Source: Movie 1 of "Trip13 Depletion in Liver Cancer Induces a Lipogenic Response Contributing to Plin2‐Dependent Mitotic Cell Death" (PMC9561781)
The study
The authors lower the level of the ATPase Trip13, a protein involved in the spindle assembly checkpoint, in human hepatocellular carcinoma cell lines and examine cell division, lipid metabolism and cell survival.

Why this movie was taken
It is the control for a pair of live recordings; the other movie shows cells transfected with siRNA against Trip13. Here, unsynchronized HLF cells (human liver cancer line) carry a control siRNA and are filmed at day 2 after transfection. They constitutively express H2B-mCherry (red, histone, marks chromosomes) and Aurora kinase A-GFP (green, a regulator of centrosome and spindle formation, used here to follow microtubule organizing centers). Single panel, confocal; the methods state one picture per minute. The printed clock runs from 00;00;00;00 to 00;00;00;40; its units are not explained and it looks like a video timecode, so real time is unsure. No scale bar is given. The movie was identified from its file caption (Movie 1) and the supplement legend.

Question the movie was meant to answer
In control cells, how do the chromosomes and the Aurora kinase A signal behave over time during mitosis?

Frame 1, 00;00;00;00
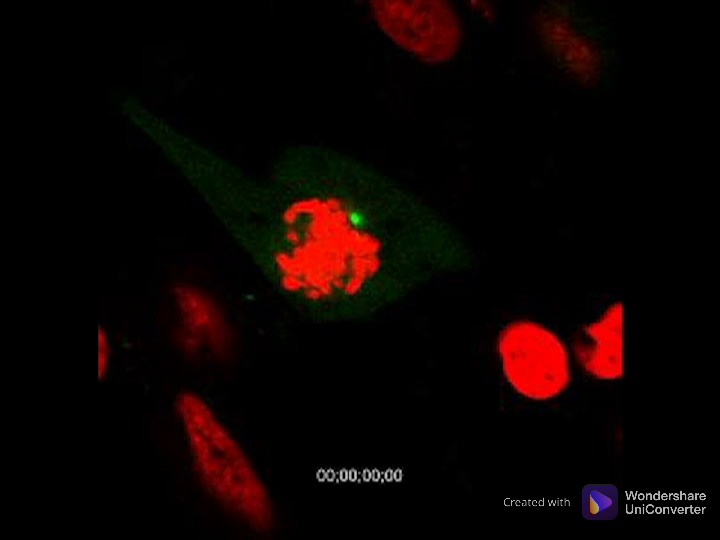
The central HLF cell has entered mitosis and is probably in late prophase or early prometaphase: its H2B-mCherry chromatin has condensed into thick, knobbly arms with a ragged outline, and no metaphase plate has formed. The cell is still spread, with a long tapering process, so mitotic rounding is incomplete. Aurora A-GFP is concentrated in one compact focus against the chromosome mass, most likely a centrosome, with a dim pool filling the cytoplasm. A bipolar spindle needs two poles; the second may lie outside this confocal plane, or the two centrosomes may not yet have separated.

In mitosis generally, Aurora A helps centrosomes mature and nucleate microtubules, which capture kinetochores and align the chromosomes. Unattached kinetochores generate the checkpoint complex that restrains APC/C and so delays anaphase. Trip13, working with p31comet, remodels Mad2 from its closed to its open form, which both helps disassemble that complex and replenishes the Mad2 needed to signal again. With Trip13 left intact by the control siRNA, this cell sets the baseline for alignment, pole behaviour and anaphase timing.

Neighbouring nuclei are mostly smooth ovals with decondensed chromatin, as in interphase. They show little Aurora A-GFP, through low expression of the reporter or cell-cycle-dependent degradation; the frame cannot say which.

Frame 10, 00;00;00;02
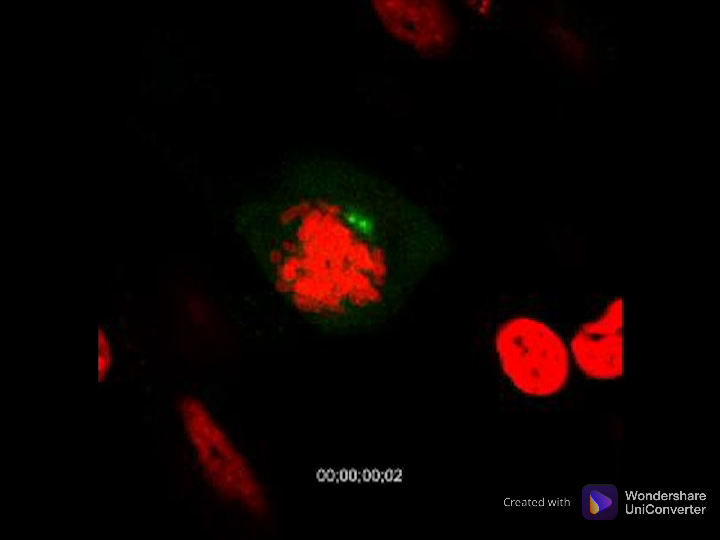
The cell now shows two Aurora A-GFP foci side by side against the same flank of the chromosomes, so it probably has both centrosomes but has not yet separated them to opposite poles. The earlier single focus may have been this pair unresolved, or the second centrosome may have just come into the plane. In other cells, kinesin-5 (Eg5) slides antiparallel microtubules to drive centrosomes apart. The hazy signal around the foci could be Aurora A on short microtubules, where TPX2 is known to recruit it.

Individual condensed chromosomes now project from the margin of the H2B-mCherry mass and no plate has formed, favouring prometaphase. Poles this close favour faulty attachments, so the checkpoint is presumably still active.

The long process is no longer visible and the cell outline is smaller, consistent with rounding, but several neighbouring nuclei also dimmed, so a focal shift may explain part of this.

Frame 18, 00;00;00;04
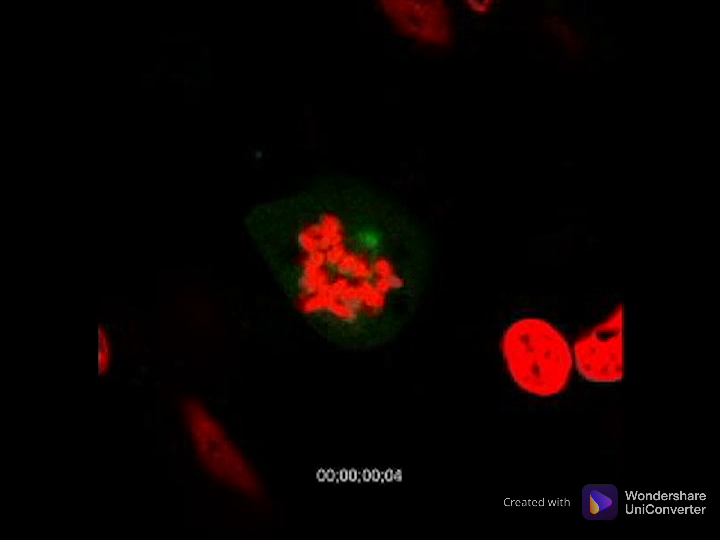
The cell is still in prometaphase and is rearranging its chromosomes around the visible spindle pole. The H2B-mCherry mass has become smaller in this plane and opened into a knobbly, C-shaped cluster with gaps inside, and the Aurora A-GFP focus now sits in its concave side. Such an arc would fit microtubules from a nearby pole pulling chromosomes toward it while polar ejection forces hold their arms away, though microtubules are unlabelled here. No plate has formed, so some kinetochores probably still lack proper attachment and keep the checkpoint signalling.

The two Aurora A-GFP foci gave way first to one, which then became dimmer and more diffuse. One centrosome may have moved out of the plane as the poles separate, perhaps along the viewing axis; loss of Aurora A is less likely this early.

The cell's pointed side has drawn in, supporting continued mitotic rounding. Because rounding also lifts the cell, the plane may now cut a different level of the chromosomes, explaining part of their apparent compaction.

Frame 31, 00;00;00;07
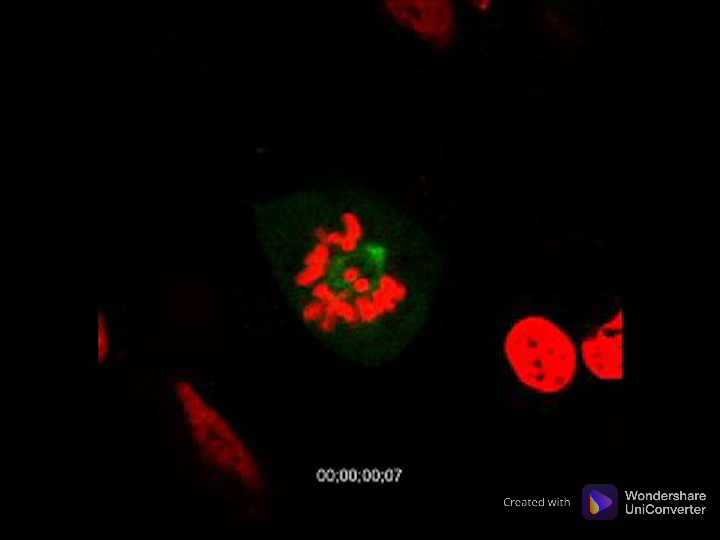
The cell is now arranging its chromosomes around a forming spindle. The H2B-mCherry cluster loosened step by step into a broken ring of separate chromosome groups, with two small chromosomes left inside. Aurora A-GFP fills this opening as a weak mesh extending inward from the bright focus, probably kinase carried by TPX2 on spindle microtubules, so the earlier C-shape was more likely part of this ring than an arc around a single pole.

In other human cells, early prometaphase chromosomes form such a ring around the nascent spindle, which exposes kinetochores to dense microtubules and speeds bi-orientation; small chromosomes often lie more centrally. The cell is still in prometaphase, and no second pole is clear, so the spindle may be tilted toward the viewer.

The focus faded and then brightened again, arguing against lasting Aurora A loss. Neighbouring nuclei also changed in section, so focal drift may explain some of the opening.

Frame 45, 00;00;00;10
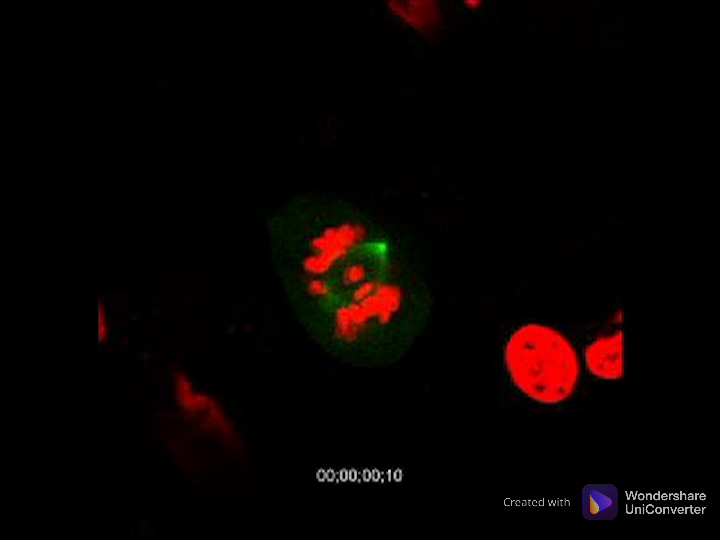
The cell is now organising its chromosomes around a clearer spindle axis, moving through prometaphase toward a plate. The Aurora A-GFP focus sharpened first into a pointed pole, with arms of signal fanning into the chromosome-free centre, probably kinase on TPX2-bound spindle microtubules. The H2B-mCherry ring then broke open opposite this pole and consolidated into two clusters flanking the spindle. With the two small chromosomes between them, they form a loose band roughly across the axis, as expected if a ring around the spindle is seen more from the side.

This is not anaphase: the pole lies between the clusters, not behind one of them. One chromosome remains off the band, away from the bright pole, so checkpoint signalling probably persists.

Faint Aurora A-GFP near that straggler may mark the second pole, slightly out of plane. The spindle may therefore have tipped toward the imaging plane, although a changed focal level, suggested by a dimming neighbouring nucleus, could also have opened the ring.

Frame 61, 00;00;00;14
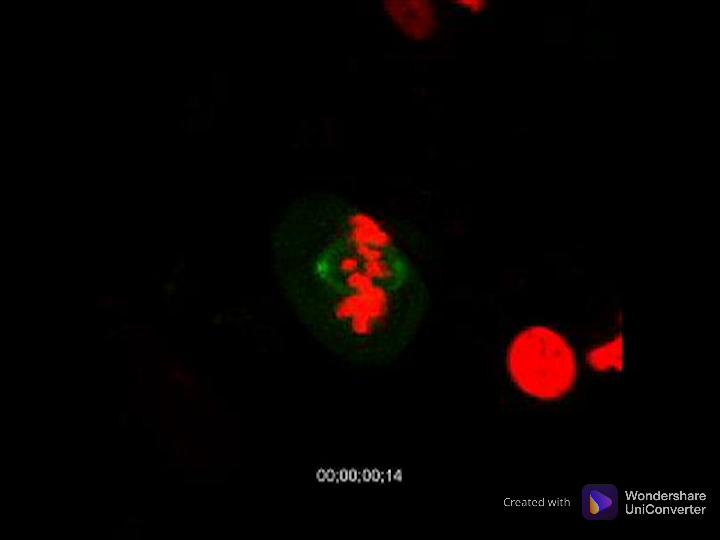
The cell has now built a clearly bipolar spindle and is drawing its chromosomes to the equator, reaching late prometaphase. A second Aurora A-GFP pole emerged where the faint signal lay, confirming it as the missing pole, and arcs of kinase now join both poles around the chromosomes, as expected for Aurora A on spindle microtubules. The spindle axis also turned within the plane, carrying the chromosome clusters with it; in other cells, cortical dynein pulling on astral microtubules does this.

The two H2B-mCherry clusters then narrowed quickly, and chromosomes between them bridged the gap, forming an irregular band across the axis. Kinetochore motors such as CENP-E, microtubule dynamics and polar ejection forces probably drive this congression. The earlier straggler merged with one cluster's edge, but a small chromosome now lies off the band toward one pole, so checkpoint signalling probably continues.

The first pole's dimming probably reflects a tilt or focal change, since a neighbouring nucleus also faded, rather than Aurora A loss.

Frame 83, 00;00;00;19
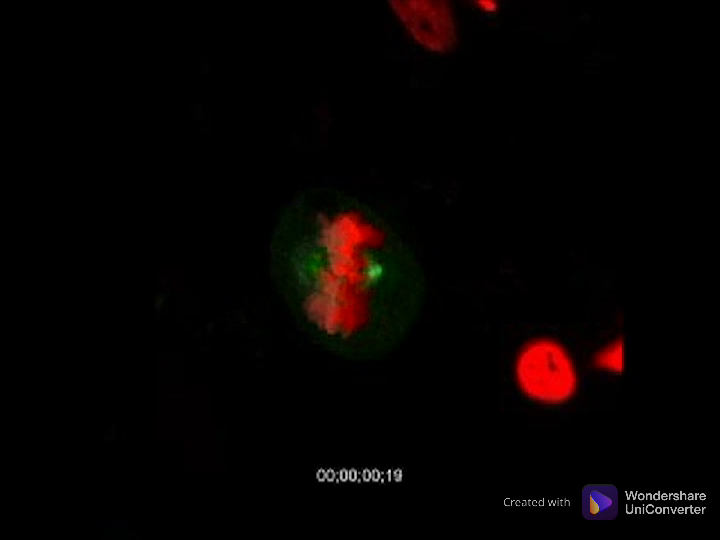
The cell has now gathered its chromosomes into a nearly continuous plate, moving from late prometaphase to about metaphase. The central chromosomes kept shifting, and one stretched toward a pole before the H2B-mCherry groups closed up within a single clock step. This fits kinetochores gaining and correcting attachments to both poles. No chromosome is now clearly stranded, but attachment and checkpoint silencing cannot be seen directly.

The fainter layer beside the brighter one is not a second chromosome set: this frame is a mixture of two successive pictures, so it shows the same plate at two positions. The plate did not widen, and sister separation has not begun. What did change is its place: between the two pictures the plate moved sideways by roughly 0.4 of its own width, so the spindle is probably being pulled about inside the cell, as cortical dynein acting on astral microtubules does in other cells. A neighbouring nucleus that stays in place but shrinks shows that the focal level is drifting too.

One pole became diffuse as the opposite one sharpened, supporting the earlier view that pole dimming reflects position rather than Aurora A loss.

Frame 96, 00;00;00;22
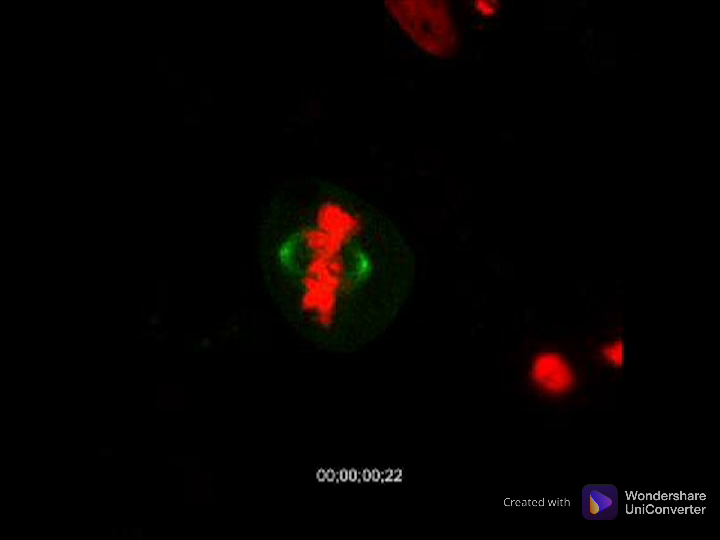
The cell is holding its chromosomes at the equator of a bipolar spindle, near metaphase, without entering anaphase. The H2B-mCherry chromosomes form one plate between the poles throughout, and its thickness hardly changes.

The plate is still unsettled: its middle loosened as a small chromosome group projected toward one pole, and then the gap largely closed, leaving that side lumpy. This fits kinetochores still adjusting their attachments, with chromosomes oscillating along the spindle. A single unattached kinetochore can sustain the checkpoint, so its signalling may persist, but no marker here reports it.

Both Aurora A-GFP poles are now distinct, each with arcs curving toward the plate, consistent with kinase at centrosomes and on TPX2-bound spindle microtubules. The diffuse pole's recovery again argues against kinase loss. Once both poles are in focus their spacing stays nearly constant, as expected of a metaphase spindle at steady length rather than one elongating in anaphase; focus is still drifting, as the shrinking neighbouring nucleus suggests.

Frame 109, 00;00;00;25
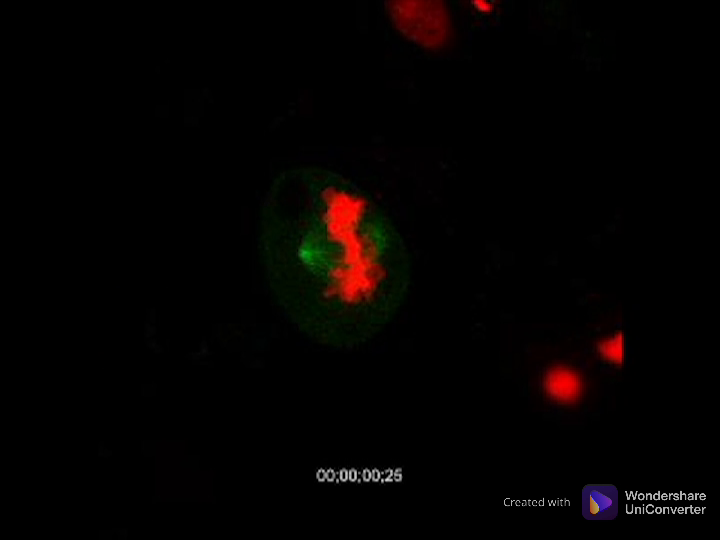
The cell briefly tightens its metaphase plate, then the plate loosens again, with no anaphase. The projecting chromosome group first merged into a compact H2B-mCherry band between two clear Aurora A-GFP poles. One step later the edges roughened and a small chromosome bulged toward one pole; now the middle is a narrow, bent bridge. This fits continued kinetochore oscillation and attachment correction, so the cell may not yet have satisfied its checkpoint, although a different optical section could also roughen the plate.

The plate also changed its angle and shifted toward one side of the cell, and the opposite pole moved the same way, so the spindle probably moved as a unit. Dynein pulling on astral microtubules is a likely cause.

That trailing pole is now sharp, with fine Aurora A-GFP fibres fanning toward the chromosomes, supporting kinase on spindle microtubules. The leading pole became faint and diffuse, probably by tilting out of plane, since kinase loss would be expected to affect both poles.

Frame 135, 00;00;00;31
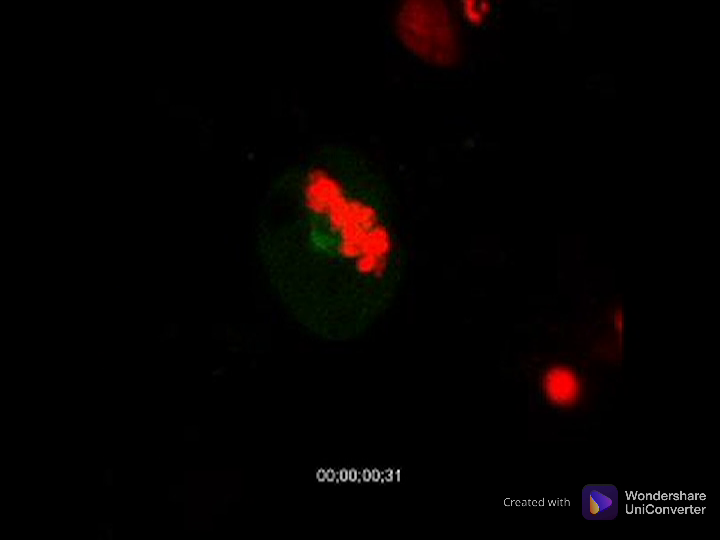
The cell turns its spindle and keeps the chromosomes together as a single metaphase-like plate, still with no visible anaphase. The H2B-mCherry plate swung to a more oblique angle and moved toward the cortex within about two clock steps, then largely held that orientation. The abrupt turn fits dynein at the cortex pulling on astral microtubules, although a changed optical section may exaggerate it.

Its narrow middle filled in, but small chromosome arms kept bulging out before the band looked thicker and more compact. Kinetochores are probably still oscillating and adjusting attachments; whether the checkpoint is satisfied cannot be read here.

The leading Aurora A-GFP pole is no longer distinguishable, and the other blurred, briefly sharpened with a fibre-like arm toward the plate, then dimmed. That recovery favours spindle tilt or focal drift over kinase loss. The shorter apparent pole-to-plate distance fits tilt too. With one pole visible, sister separation along the viewing axis cannot be fully excluded, but no second chromosome set appears.

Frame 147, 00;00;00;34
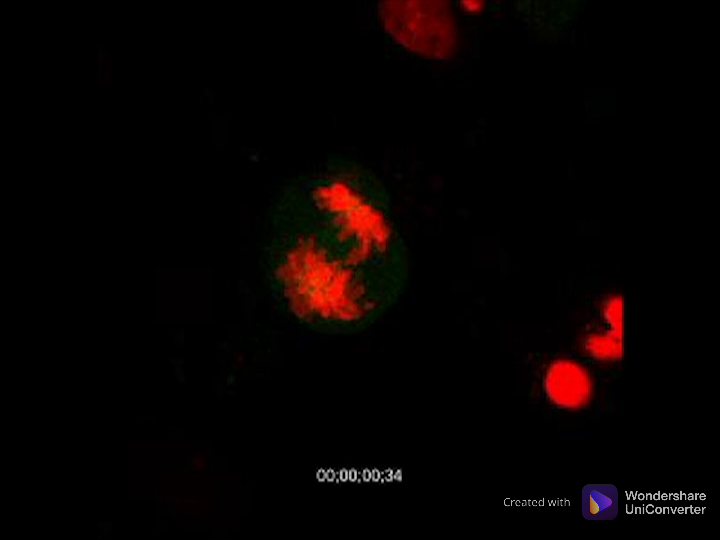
The cell has entered anaphase and is pulling its sister chromatids into two sets. The H2B-mCherry plate first broadened into a rounded mass, through tilt or early separation, then split within about one clock step into two sets with trailing arms and strands between them. A chromosome-poor gap has now opened, though one arm from the set nearer the cortex still reaches toward the other set. It could be a long arm or a lagging chromatid; a lasting bridge is not established.

The switch implies that checkpoint inhibition of APC/C has been lifted. Securin destruction then normally frees separase to cut cohesin, while shortening kinetochore fibres and spindle elongation move the sisters apart. None of these is labelled here.

One set looks edge-on and the other broader, as if seen more face-on, so the spindle is probably tilted or bent. Aurora A-GFP shows no distinct poles, but they were already fading before the split, so this cannot be read as degradation. No clear cleavage furrow is visible yet.

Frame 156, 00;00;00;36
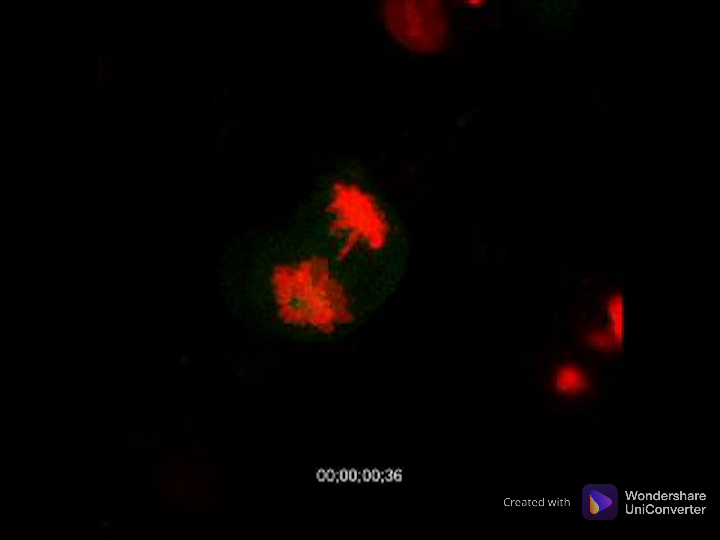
The cell is progressing through anaphase and probably beginning cytokinesis. The gap between the sister sets cleared first. The arm that reached across now ends freely and trails from the set nearer the cortex, so it was more likely a long chromosome arm than a persistent bridge. The two H2B-mCherry sets then moved about a fifth farther apart as the cell lengthened, while each set changed little in area; spindle elongation and shortening kinetochore fibres could both contribute.

The dim Aurora A-GFP cytoplasm now outlines a notch on one flank between the sets, while the opposite flank stays smooth. This fits a one-sided early furrow. In other animal cells, midzone and astral microtubules activate RhoA at the equator, which assembles a contractile actomyosin ring. Focal drift, shown by shrinking neighbouring nuclei, could exaggerate the shape change.

The other set looks like a rosette with a small central hole, supporting a tilted or bent spindle that shows this set nearly face-on. A weak patch of Aurora A-GFP lies in that hole, about twice as bright as the surrounding set, so this pole probably still holds kinase and is being viewed end-on through the ring of chromosomes. No pole is distinct at the set nearer the cortex, where tilt and degradation cannot be told apart.

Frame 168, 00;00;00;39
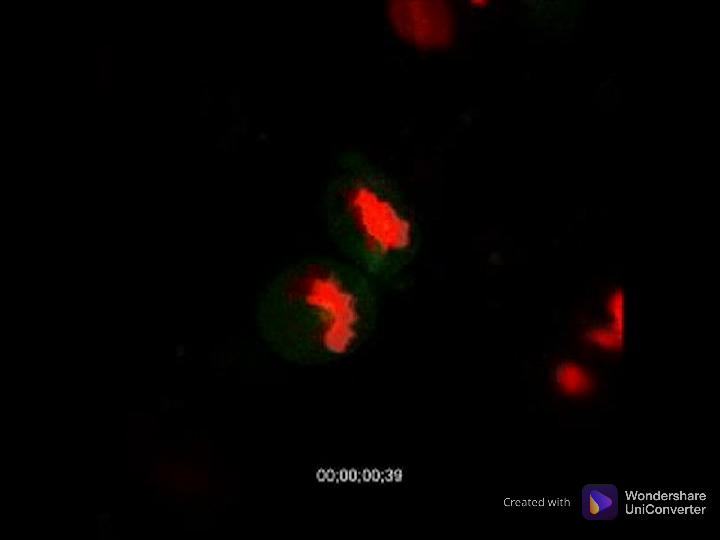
The cell is cleaving in two as it passes from late anaphase into probable telophase. Its furrow first deepened on the notched flank, then drew in on the opposite side, leaving two rounded daughters joined at a narrow neck. This confirms the notch as a real, initially one-sided furrow, presumably driven by actomyosin. Abscission is not shown.

Both H2B-mCherry sets have drawn in their trailing arms and become compact bars, with no chromatin left in the neck. The rosette turned into an edge-on arc, concave away from its sister, as expected when chromosomes gather around a pole. The Aurora A-GFP patch in its centre brightened into a clear focus for one picture, then became a faint spot in the concavity. This confirms that this pole kept kinase through anaphase, and the rapid rise and fall points to tilt or focus rather than turnover. Signal also gathers between the sister's chromosomes and the neck; Aurora A is known on the central spindle during mitotic exit in other cells [PMC4685928], so this is probably kinase on midzone microtubules.

A small bulge at the far end of one daughter may be a polar bleb relieving cortical pressure. The double edges of the chromosome sets in this frame come from two successive pictures being mixed, not from extra chromatin.

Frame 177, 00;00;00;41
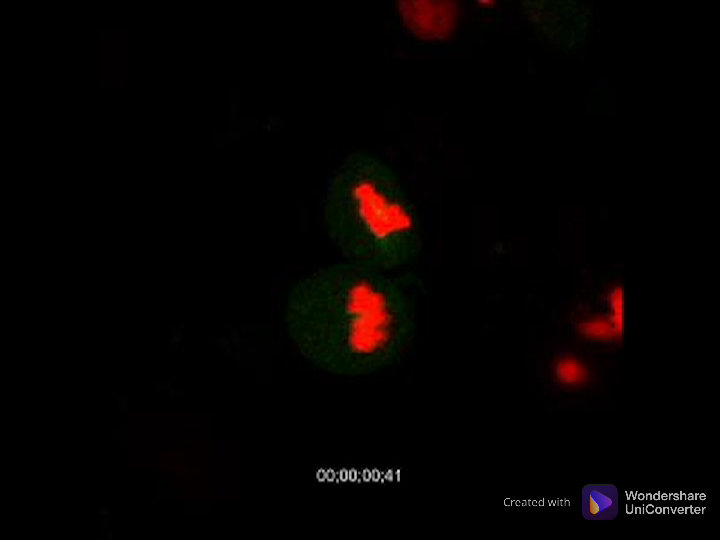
The two daughter cells are probably in telophase and settling against each other as cytokinesis advances. The daughter that had shown the chromosome arc swung about the neck and now lies flush against its sister along a broad, dark boundary. Spindle disassembly and returning adhesion could both allow this, but abscission cannot be judged here.

Its H2B-mCherry arc straightened and filled in to a shorter, lumpy bar, while the sister's set narrowed to a wedge. Both remain dense, so decondensation is not yet evident; rotation may explain some of the shape change. No chromatin lags between them.

The Aurora A-GFP focus in the arc's concavity brightened again, as did the fibre-like signal between the sister's chromosomes and the neck, probably midzone microtubules; both then fell by about half in one step. APC/C-Cdh1 is known to destroy Aurora A during mitotic exit [PMC4685928], but the cytoplasmic signal did not drop, so a focal change or spindle disassembly explains this step better than loss of the kinase.

The bulge has merged into a smooth outline, supporting a transient polar bleb. This control cell thus aligned its chromosomes, separated them into two sets and cleaved; if each clock step is one minute, anaphase began roughly half an hour into the recording.

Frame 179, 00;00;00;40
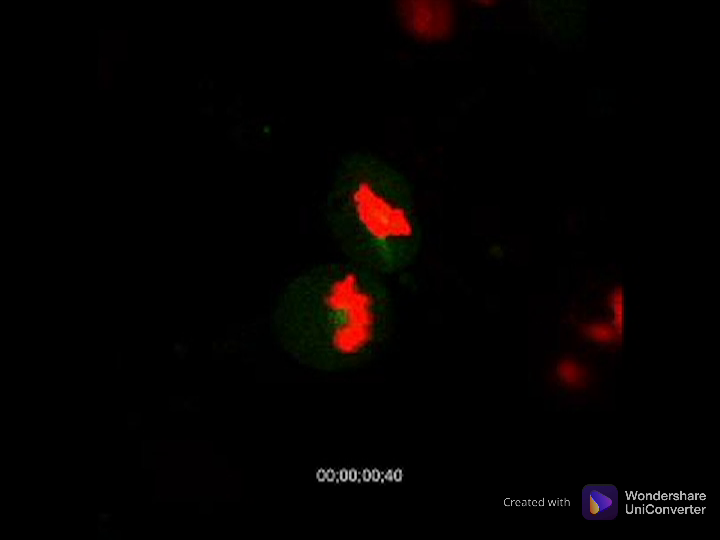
The daughters have not reversed their exit from mitosis: the printed clock steps back from 41 to 40, and this is the earlier telophase picture shown again. Read in clock order, the daughter with the curved chromosome set still holds Aurora A-GFP in the concavity, probably at its spindle pole, and its sister has a fibre-like streak between chromosomes and neck, probably midzone microtubules. One step later both signals are weaker but still present, the H2B-mCherry arc has filled in, and the daughters meet along a broader boundary.

Neighbouring nuclei also differ in sharpness between these two times, so a focal change or rotation could explain much of the fading.

The endpoint is unchanged: this control cell formed two compact, separate chromosome sets and cleaved, while abscission, chromatin decondensation and nuclear envelope reassembly remain unshown.

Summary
Dividing cells build a bipolar spindle, attach sister kinetochores to opposite poles, and delay anaphase through the checkpoint until attachment is complete. This HLF cell started with condensed chromosomes and Aurora A-GFP at one focus (clock 00), then two adjacent foci (02). It rounded and arranged its chromosomes in a ring around the forming spindle (07–10). A second pole was clear by 11, and a nearly continuous plate formed by 18. Chromosomes kept bulging from the plate while the spindle shifted and turned (19–31), probably through attachment adjustment and cortical dynein. Sister sets were splitting at 33 and separated by 34, implying that APC/C had been released from inhibition. A furrow began on one side by 36, and the cell cleaved into two rounded daughters with compact chromosome sets by 39–41. Each clock step brings about one new picture, so at the stated one picture per minute prometaphase to cleavage took about 40 minutes, but the clock's units are unconfirmed. Checkpoint proteins, microtubules and Trip13 were not labelled.

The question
In this control cell, condensed chromosomes form a ring (07–10), congress to a plate (18–22), separate into two sets (33–36) and end in two daughters (39–41) without a persistent bridge or stranded chromosome in the plane. Aurora A-GFP goes from one or two adjacent foci (00–02) to two opposed poles with spindle-like arcs (from 11, clearest at 20–23). Distinct poles are lost from view at 33–34, but weak signal is back at one pole by 35, brightens at 37, and appears with a streak near the neck from 38. Both halve by 41 while the cytoplasmic signal holds steady, so the movie ends with no clear sign of Aurora A destruction. The movie answers the chromosome part clearly for one cell, and the Aurora A part only partly, because tilt and focal drift hide poles. It cannot show Trip13's effect without the knockdown movie and more cells.

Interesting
First, the centrosomes lay close together while chromosomes were already condensed (02), and opposed poles appeared only by 11. Separation may therefore finish after nuclear envelope breakdown, a route that raises attachment errors and goes with a chromosome ring in other cells [PMC9101661]. Confidence is low to moderate, since a pole may have been out of plane. Z-stacks with centrin and a nuclear envelope marker would test it.

Second, the plate loosened repeatedly before anaphase (21–31). This could mean slow attachment correction, which matters because chromosomal instability is common in liver cancer. Confidence is moderate that chromosomes moved, low on the cause. Tracking kinetochores with fluorescent Mad2 in three dimensions, including in non-cancer hepatocytes, would test it.

Third, the plate turned by about 50 degrees and shifted toward the cortex (23–27), then the furrow began on one side (36). Off-centre spindle position may bias where the furrow starts. Confidence is moderate for the one-sided furrow, low for the link. Imaging RhoA activity and myosin in z-stacks while perturbing dynein or LGN would test it.

